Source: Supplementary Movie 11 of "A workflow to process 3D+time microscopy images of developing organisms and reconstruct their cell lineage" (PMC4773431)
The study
The authors build software that detects nuclei in 3D time-lapse recordings of live embryos (zebrafish, ascidian, sea urchin), tracks the cells and displays the lineages for checking and analysis.

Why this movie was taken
It illustrates fate mapping in a digital specimen. A wild-type zebrafish embryo (apparently data set Dr1), with H2B-mCherry nuclei and eGFP-HRAS membranes, was imaged by two-photon microscopy at about 26 °C. The movie shows the reconstruction, not raw fluorescence: each dot is a detected nucleus, coloured by the population it was manually assigned to from position and behaviour. Blue: epiblast; yellow: hypoblast; cyan: enveloping layer (EVL). In the early part, white lines (a 3D Delaunay triangulation) join neighbouring EVL nuclei. Single panel; the first frame is labelled sphere stage, animal pole outside view. Clock in hours post fertilization (hpf), 4.24 to 10.85; Dr1 was imaged every 67 s. Only part of the embryo was imaged (700 × 700 × 142 µm). No scale bar in the frames shown.

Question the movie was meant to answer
How do the cells of these three populations move relative to one another over this period?

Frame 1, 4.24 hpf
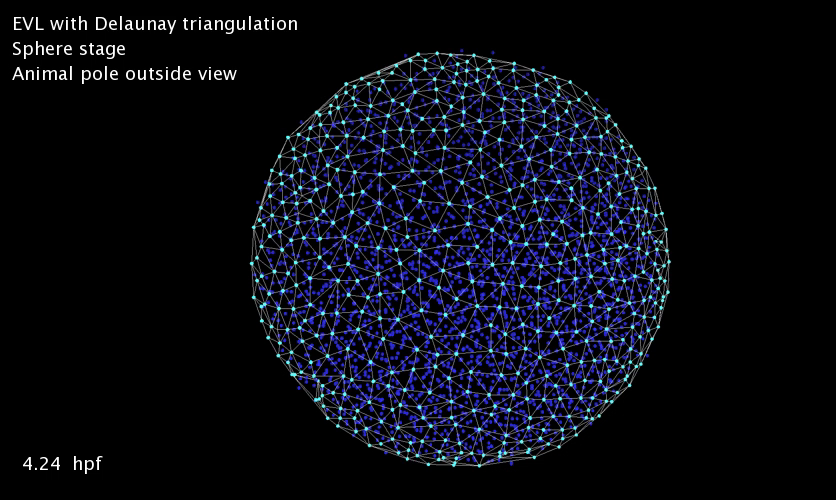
The system is the zebrafish blastoderm, a cap of cells sitting on one large yolk cell. Its outer cover, the EVL, is a thin epithelium whose cells are joined by tight junctions, and it seals the embryo. Beneath it lie loosely packed, motile deep cells, which build the embryo proper, whereas the EVL becomes the temporary periderm. In epiboly, known from other work, deep cells intercalate radially and the blastoderm thins and spreads over the yolk, with the yolk syncytial layer helping to pull the EVL margin vegetally. From about 50% epiboly, mesendoderm precursors internalize at the margin and form the hypoblast under the epiblast. Tracking the assigned nuclei asks how these three populations move relative to one another.

At 4.24 hpf the embryo is at sphere stage, probably just before or at the onset of doming. EVL nuclei are widely and fairly evenly spaced, as expected of broad, flat cells in a single sheet; the lines join neighbouring nuclei and are not cell borders. Far more deep nuclei show through between them, partly because several depths are superimposed. All carry the epiblast assignment, and no hypoblast nuclei are visible, which fits a stage before internalization.

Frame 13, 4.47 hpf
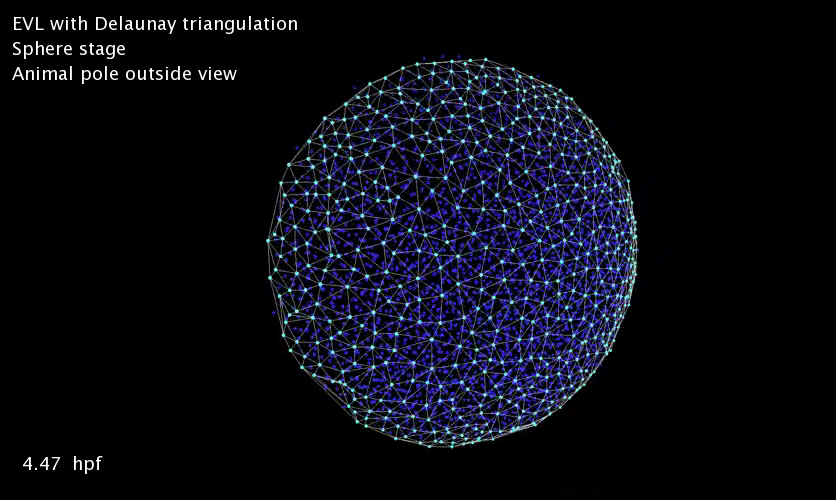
EVL cells are dividing within the sheet. At least 18 EVL nuclei are replaced by pairs during these 14 minutes, the two daughters appearing on either side of the mother's position. Within about five minutes most pairs have moved apart to near the ordinary EVL spacing, and both daughters remain in the cover. In other zebrafish work the EVL is most proliferative between dome and 50% epiboly [PMC8034978], and divisions in the plane let it spread without losing cells to the deep layer.

The EVL otherwise stays a continuous single-layered cover. Among nuclei that can be followed, about nine-tenths of neighbour links persist, so division rather than cell shuffling is the main change. The narrowing outline and the crowding at one edge come mainly from the turning view, which shows the curved flank obliquely.

Epiblast-assigned nuclei stay densely packed beneath, with no large-scale sorting. Deep cells are probably jostling and dividing too, but any radial intercalation or doming would move them in depth and cannot be separated from the rotation. No hypoblast nuclei have appeared.

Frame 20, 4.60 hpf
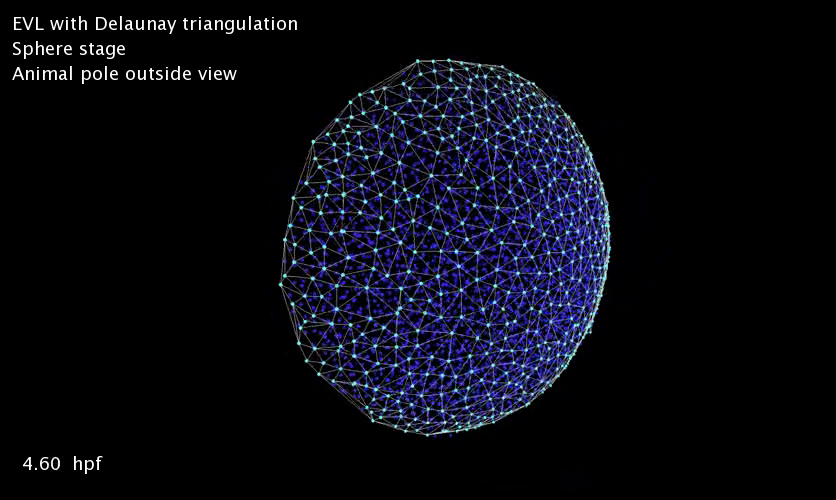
The EVL holds together as an unbroken single sheet over the deep cells for these eight minutes, while a few of its cells still divide. At about 4.49 hpf one nucleus in the sheet is replaced by two daughters that stay side by side within it, and another pair forms the same way at about 4.54 hpf, nearer the crowded flank. Fewer divisions can be followed than in the preceding minutes, though the oblique view of the flank hides some.

About nine-tenths of the links between followable EVL nuclei persist. That fits what is known from other work: by this stage EVL cells are tightly joined, largely lineage-restricted, and divide within the plane, so the cover can enlarge without shedding cells into the deep layer. The growing crowding along one flank is still the turning viewpoint.

The rim is probably the limit of the imaged volume rather than the true EVL margin, so its outline cannot be used to judge spreading over the yolk. Doming and radial intercalation may be starting but are not shown here, and no hypoblast nuclei have appeared.

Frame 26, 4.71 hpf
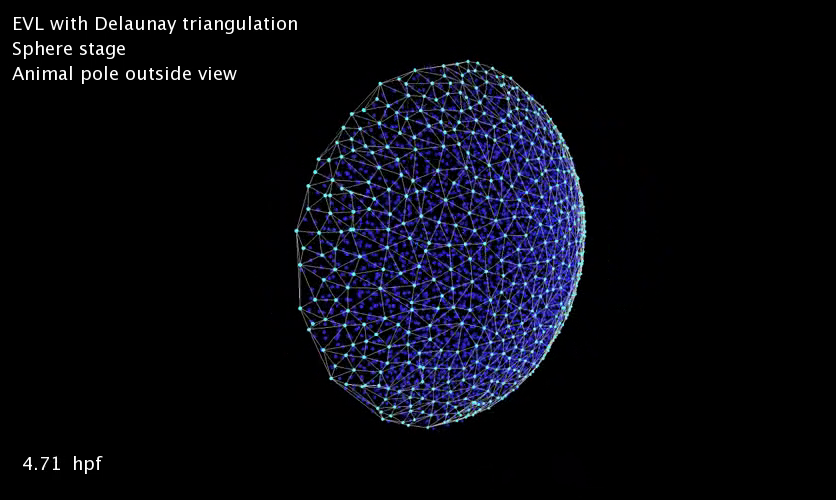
The EVL keeps its neighbour relationships over these six or seven minutes, as expected of an epithelium whose junctions hold cells in place, yet its cells go on dividing. About seven nuclei are each replaced by two daughters between 4.61 and 4.69 hpf, including some in the middle of the sheet. Most sisters draw apart over the next few minutes and stay neighbours in the same layer. Apart from these insertions, about 95% of the links between followable nuclei persist, with no hole opening and no patch flowing past the rest. The narrowing outline is still the turning viewpoint.

A few close EVL pairs remain paired throughout. Recent sisters can explain some; double detection of one nucleus, or a binucleate cell, is possible for others.

Epiblast-assigned nuclei remain densely packed beneath the cover, without visible sorting. Deep cells can probably shift against the EVL because they adhere more loosely, but no such slippage can be resolved here. No hypoblast nuclei have appeared.

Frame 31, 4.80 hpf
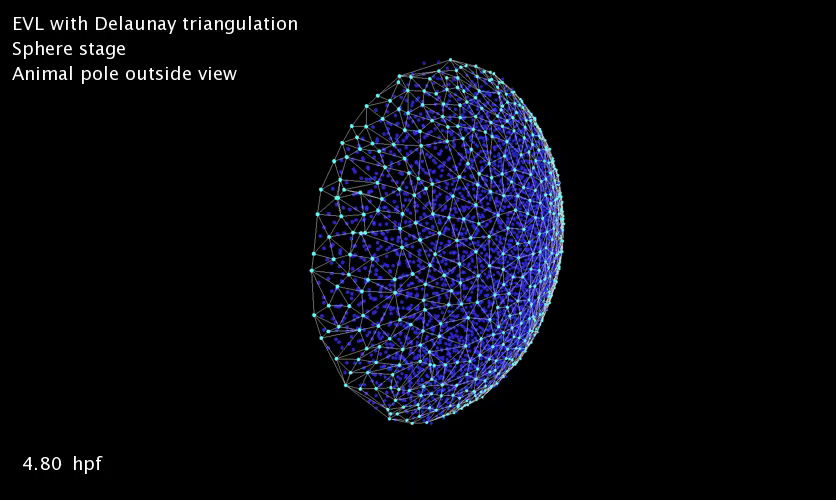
The EVL still behaves as a coherent epithelium, and its cells show no clear exchange of neighbours over these five to six minutes. One nucleus in the middle of the sheet stays the hub of many links throughout, so its surroundings are stable. Its cell is probably broad: in other epithelia, larger cells tend to have more neighbours. The links show only nuclear proximity, however, and could miss small junctional changes.

Division has become rare among the nuclei that can be followed: only one, near the upper rim, is replaced by a pair, at about 4.77 hpf. The older close EVL pairs change little and not together, by amounts small enough to be detection error or viewpoint. The turning view hides much of the crowded flank, so this does not prove a true drop in proliferation.

At the upper rim, a couple of epiblast-assigned nuclei now lie just outside the linked EVL. Deep cells breaking through a sealed epithelium is unlikely; EVL nuclei at the edge of the imaged volume were more probably missed or left unassigned. Doming is not shown, and there are still no hypoblast nuclei.

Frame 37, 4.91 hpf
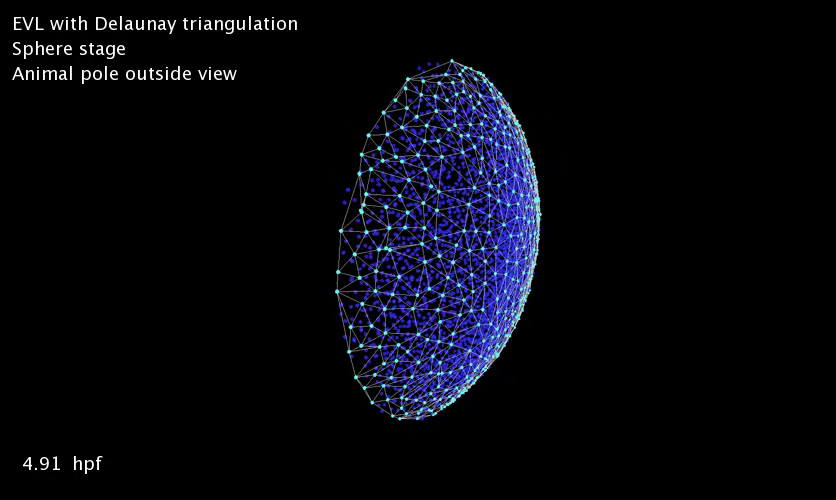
The EVL remains a continuous epithelium over the deep cells during these six to seven minutes. Where the sheet can be followed, its nuclei keep much the same neighbours, with no spreading or mixing beyond the continued turning of the view.

The one abrupt change is at the rim, where an EVL nucleus drops out of the network between about 4.84 and 4.86 hpf and the links bridge inward behind it. Epiblast-assigned nuclei, first one and then two, remain outside the new boundary. Loss within about a minute fits a missed nucleus or broken track better than a cell leaving the epithelium, and supports my earlier suspicion about incomplete assignment at this edge. An EVL division whose daughters did not inherit the label is possible, but the dots cannot show it.

The inward notch is therefore probably not a tear or a local retraction. Deep cells remain densely packed, no hypoblast nuclei have appeared, and doming is still undemonstrated.

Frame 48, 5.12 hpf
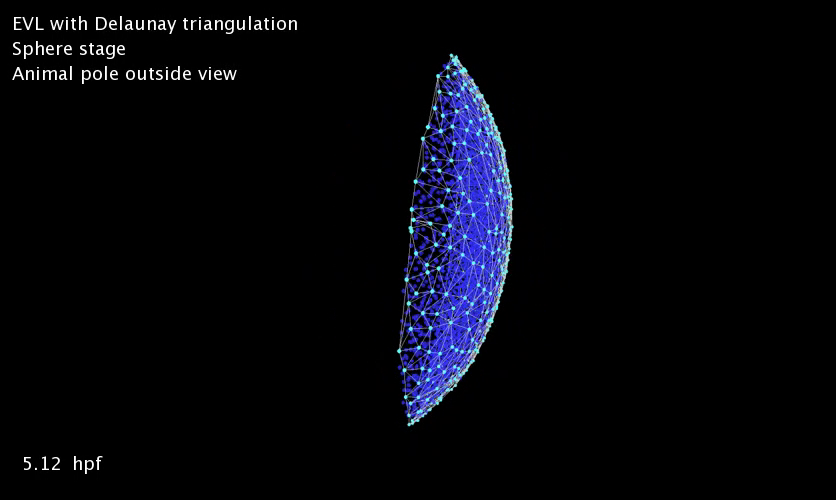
The EVL still lies as a single thin cover over the deep cells, and the view, now turned almost side-on, shows this layering directly. EVL nuclei line the convex outer face, with epiblast-assigned nuclei packed on their inner side and none seen breaking through it. The imaged cap is shallow, about a quarter as deep as it is wide, so the flatter edge opposite is probably the limit of the imaged volume and not the embryo's margin. It therefore does not reveal whether yolk is pushing up beneath the cap, although dome stage has probably been reached by this time.

A stretch of the rim EVL drops out of the network within about a minute, between 5.03 and 5.04 hpf, leaving several epiblast-assigned nuclei outside. Some may be the same EVL nuclei reassigned. Such sudden loss again argues for interrupted tracks or labels, not retraction. One more EVL nucleus is probably replaced by two daughters at about 4.93 hpf, while older close clusters persist without clearly separating. No hypoblast nuclei have appeared.

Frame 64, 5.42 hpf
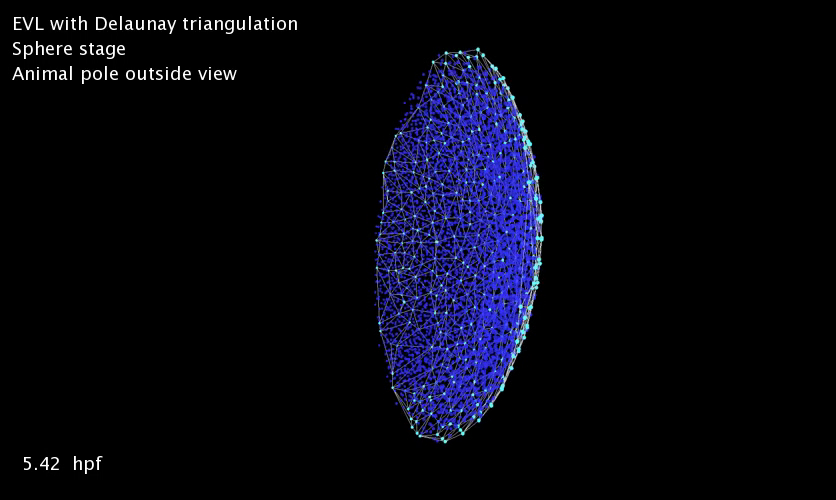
The deep cells now appear to form a curved layer lining the EVL, rather than a solid plug filling the cap. The turning view passes edge-on and looks obliquely into the yolk-facing side, where EVL nuclei remain visible through sparse epiblast-assigned nuclei. Those nuclei look densest toward the flank, where the line of sight probably crosses overlapping parts of the layer; a solid cap should look densest through its thickest part.

The hollow is probably yolk that has domed upward as deep cells spread and thinned around it. A companion raw-data movie, apparently of the same embryo on the same clock, supports this: 68 µm below the surface, deep-cell nuclei fill the center at 4.2 hpf, whereas by about 5.4 hpf the center is nearly free of cells and holds a few large nuclei, probably of the yolk syncytial layer. The present view alone has no earlier inside view for comparison.

The EVL persists as the outer sheet, with no obvious sorting. The smaller EVL nuclei are on the far side, so they have not shrunk. Some epiblast-assigned nuclei still lie outside the linked rim, and no hypoblast nuclei are visible.

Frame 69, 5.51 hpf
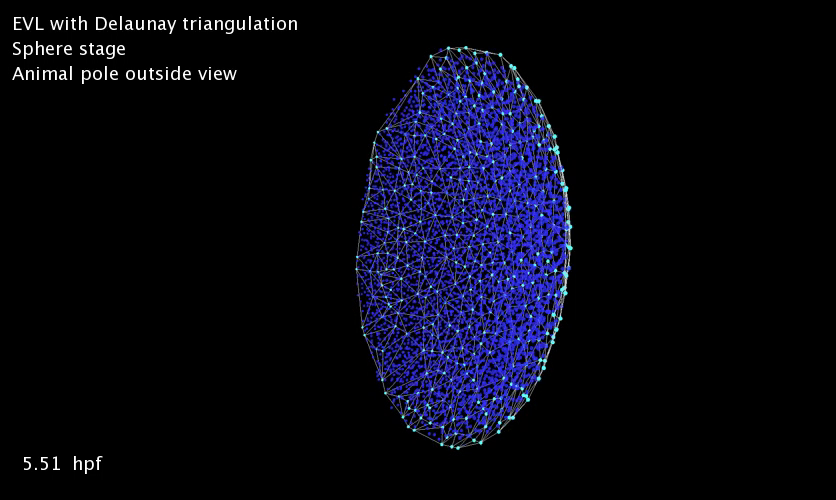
The deep cells still lie as a curved layer inside an intact EVL, and the opening view of the yolk-facing side supports that reading. As the line of sight turns away from the flank, the dense band of epiblast-assigned nuclei there loosens and gaps appear between them. Much of that crowding was therefore overlap along the layer, not a real concentration of cells. A blastoderm already lining a yolk dome fits, but five minutes of rotation cannot show cells intercalating radially or the layer thinning.

Recognizable EVL nuclei keep largely the same neighbours, with no hole or local flow, so the cover remains coherent. The rim still has a few epiblast-assigned nuclei outside the links, though fewer project beyond them from this angle, which need not mean any cell moved.

No hypoblast nuclei have appeared. Companion movies apparently of this embryo follow the standard staging clock closely, so it is probably near 50% epiboly, when internalization at the margin is expected to begin. The shallow imaged cap probably ends short of that margin.

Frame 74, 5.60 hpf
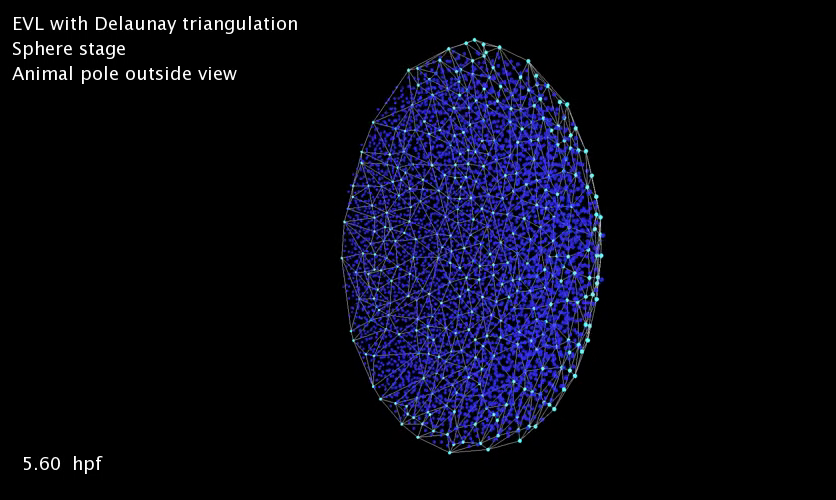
The EVL remains a coherent epithelium outside the deep cells for another five to six minutes, and neither population shows a directed movement of its own. Across the middle of the sheet, EVL nuclei stay beside largely the same neighbours, and the broader outline comes from the view turning further toward the yolk-facing side.

The epiblast-assigned nuclei crowded along the nearer flank keep spreading apart in this view, which again fits overlap within a curved deep-cell layer. Radial intercalation is probably thinning that layer, but this increasingly face-on view hides thickness, so it adds no direct evidence for thinning.

At the nearer rim, a couple of epiblast-assigned nuclei come to lie just outside the linked EVL from about 5.57 hpf, and the network's boundary changes in small steps elsewhere. As before, incomplete assignment at the edge of the imaged volume explains this better than deep cells crossing a sealed epithelium. No hypoblast nuclei have appeared, so there is still no sign of internalization.

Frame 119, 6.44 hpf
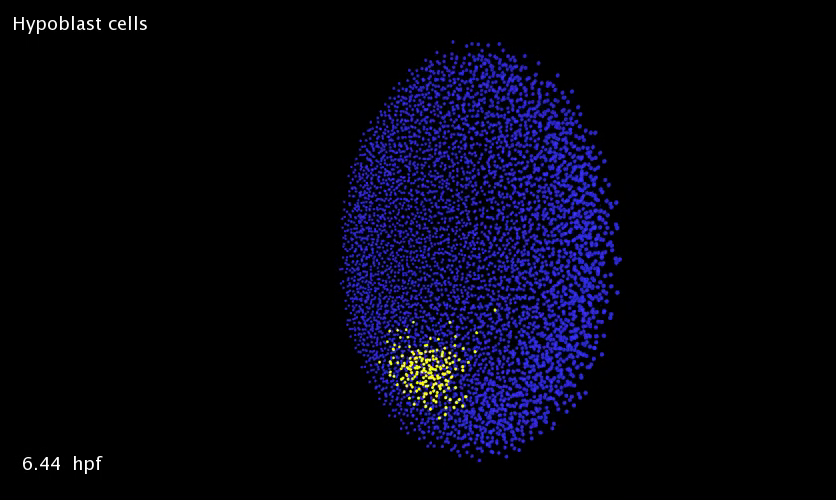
EVL and epiblast are spreading together while hypoblast cells begin to arrive beneath them. Once the view steadies, from 5.70 to 6.09 hpf, nuclei of both layers flow outward from the middle of the cap in every direction, by nearly the same distance at matching places, as expected of epiboly. The EVL expands by roughly 4-8% per axis over these 24 minutes. The outline stays constant, so the view is not enlarging, and no clear slippage between the layers is measurable.

The first two hypoblast nuclei appear at about 5.70 hpf, a little inside one side of the rim. They are a loose scatter by 5.9 hpf and a dense cluster of well over a hundred by 6.44 hpf. Through much of this rise their number doubles about every 8-10 minutes, too fast for division alone. The imaged cap is too shallow to reach the margin at this stage, so cells that internalized there are probably migrating up through its depth limit. A single compact cluster suggests the dorsal, shield-forming sector, and companion movies apparently of this embryo are captioned late shield from about 6.1 hpf. Manual assignment blurs the exact onset.

The EVL's disappearance everywhere between 6.09 and 6.11 hpf is a display change, not cell loss.

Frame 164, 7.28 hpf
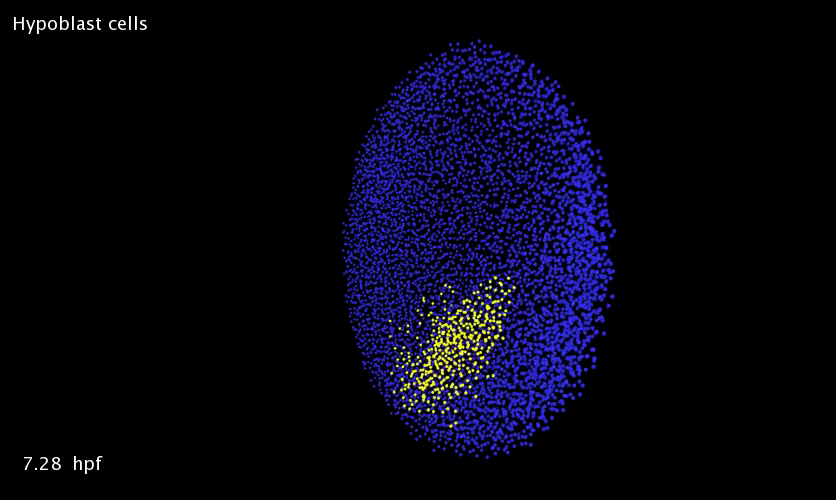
The hypoblast is now extending into a tongue along the yolk-facing side of the epiblast. Its rear stays near the rim as its front advances toward the center, near the animal pole. Scouts lead at first, then gain little after about 6.85 hpf as denser followers close the gap. The tongue lengthens without clearly narrowing, so it shows migration better than convergence.

The epiblast moves differently. Away from the tongue its nuclei keep flowing outward from the middle of the cap toward the rim on all sides, as in epibolic spreading, and beside the hypoblast that means opposite to it. Around the tongue the epiblast barely moves, while the hypoblast body travels about a tenth of the cap's height. The outline is steady, so the hypoblast really is sliding past the epiblast. The outward flow also explains why epiblast nuclei thin centrally, although depth overlap still adds to the crowding at the flanks.

Hypoblast number roughly doubles in 50 minutes, far slower than before, so division could contribute, though continued entry from below probably supplies many cells. This fits the dorsal sector near late shield stage, when, in other zebrafish work, the prechordal plate leads the forming axis from the shield toward the animal pole [PMC4339552].

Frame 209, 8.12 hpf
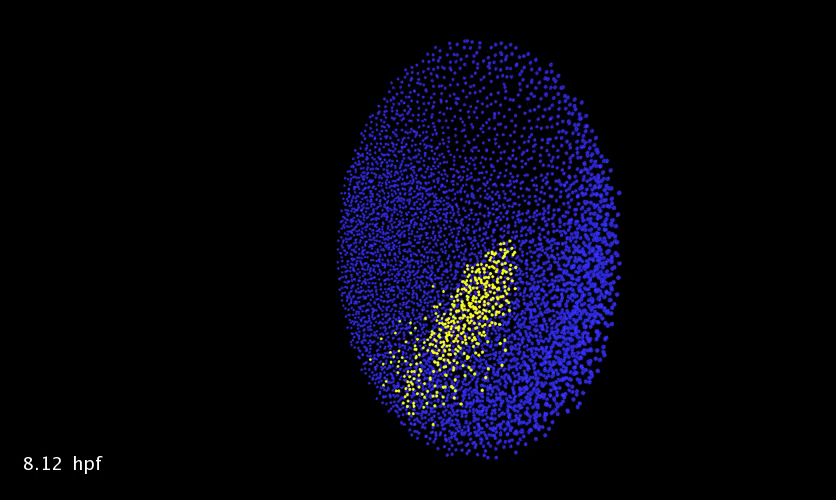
The hypoblast keeps migrating animalward as a compact wedge while much of the epiblast moves the opposite way. The front gains less than a tenth of the cap's height, with a slow spell around 7.6-7.8 hpf, and reaches the middle of the imaged cap, near the animal pole. Cells that lagged along one side merge into a denser body, but that body narrows only slightly, by about a tenth, so convergence adds little to migration here. Adhesion among leading cells could keep the group tight.

The rear stays near the rim but grows sparse, with nuclei scattered sideways, and total number rises only slightly. New entry has therefore probably slowed, and the trailing cells are left behind or more loosely adherent; some may be endoderm, which in other work wanders on the yolk surface [PMC4339552].

Epiblast nuclei beyond the hypoblast front and on both flanks drift toward the dorsal side, thinning markedly on the side opposite the hypoblast. Opposing ectoderm and mesendoderm flows are known from other zebrafish work [PMC12227548], and dorsal convergence with spreading would explain the thinning, though some turning of the whole embryo may contribute. This is probably near 75% epiboly.

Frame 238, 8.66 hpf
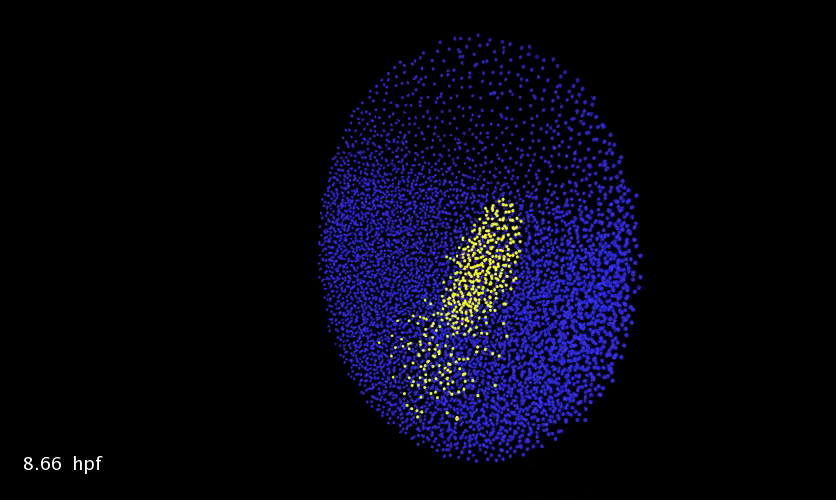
The hypoblast speeds up and separates into a cohesive leading group and a looser trailing population. The leading mass, probably prechordal plate, gains about a tenth of the reconstruction's height in half an hour, roughly twice its earlier pace, at nearly constant length and width, so this is collective migration rather than further convergence. Its front passes the middle of the imaged cap. The scattered cells behind follow at about half its speed or less, so a neck forms between the two. In other work prechordal plate cells form a cohesive, fast group ahead of slower notochordal cells [PMC7609436]; the stragglers may also include endodermal precursors. Notochord precursors should follow as a dense column, so some may carry the epiblast assignment.

The epiblast now shows two flows. Nuclei on the anterior flanks still move against the hypoblast, and the boundary between sparse and dense epiblast sharpens and recedes toward its front. Along the axis behind the front, however, epiblast-assigned nuclei begin moving with the hypoblast at up to half its rate, while flank nuclei do not. That shear cannot be a simple turn of the view. It fits friction that drags the overlying neural ectoderm, or unassigned axial mesoderm moving forward.

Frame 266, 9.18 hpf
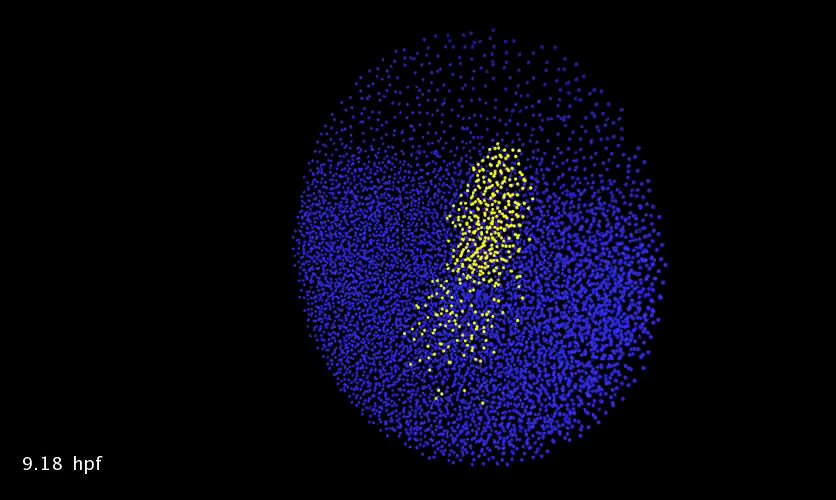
The leading hypoblast group moves at its fastest yet as one cohesive body and crosses under the edge of the dense epiblast. Its front gains about an eighth of the reconstruction's height in half an hour, starting just behind that edge and ending slightly beyond it, and its rear follows closely. Most trailing cells advance too, at roughly half the speed, leaving only a few near the rim, so the neck persists.

The epiblast is being sheared along the axis. Epiblast-assigned nuclei in a narrow midline band move forward at more than half the hypoblast's rate, whereas movement falls off on both sides and reverses at the outermost flanks. Drift of the whole embryo would not give this pattern, and a companion velocity map, apparently of the same embryo, also shows a fast axis of 2-3 µm/min between slow flanks. In other work the rear of the migrating prechordal plate drags neural ectoderm forward through E-cadherin-dependent adhesion [PMC12227548]. Notochord precursors left under the epiblast assignment could also contribute to the band.

The boundary between dense and sparse epiblast stays nearly still, so the hypoblast clearly gains on it. Hypoblast number changes little, and the group's slight broadening matches the turning view.

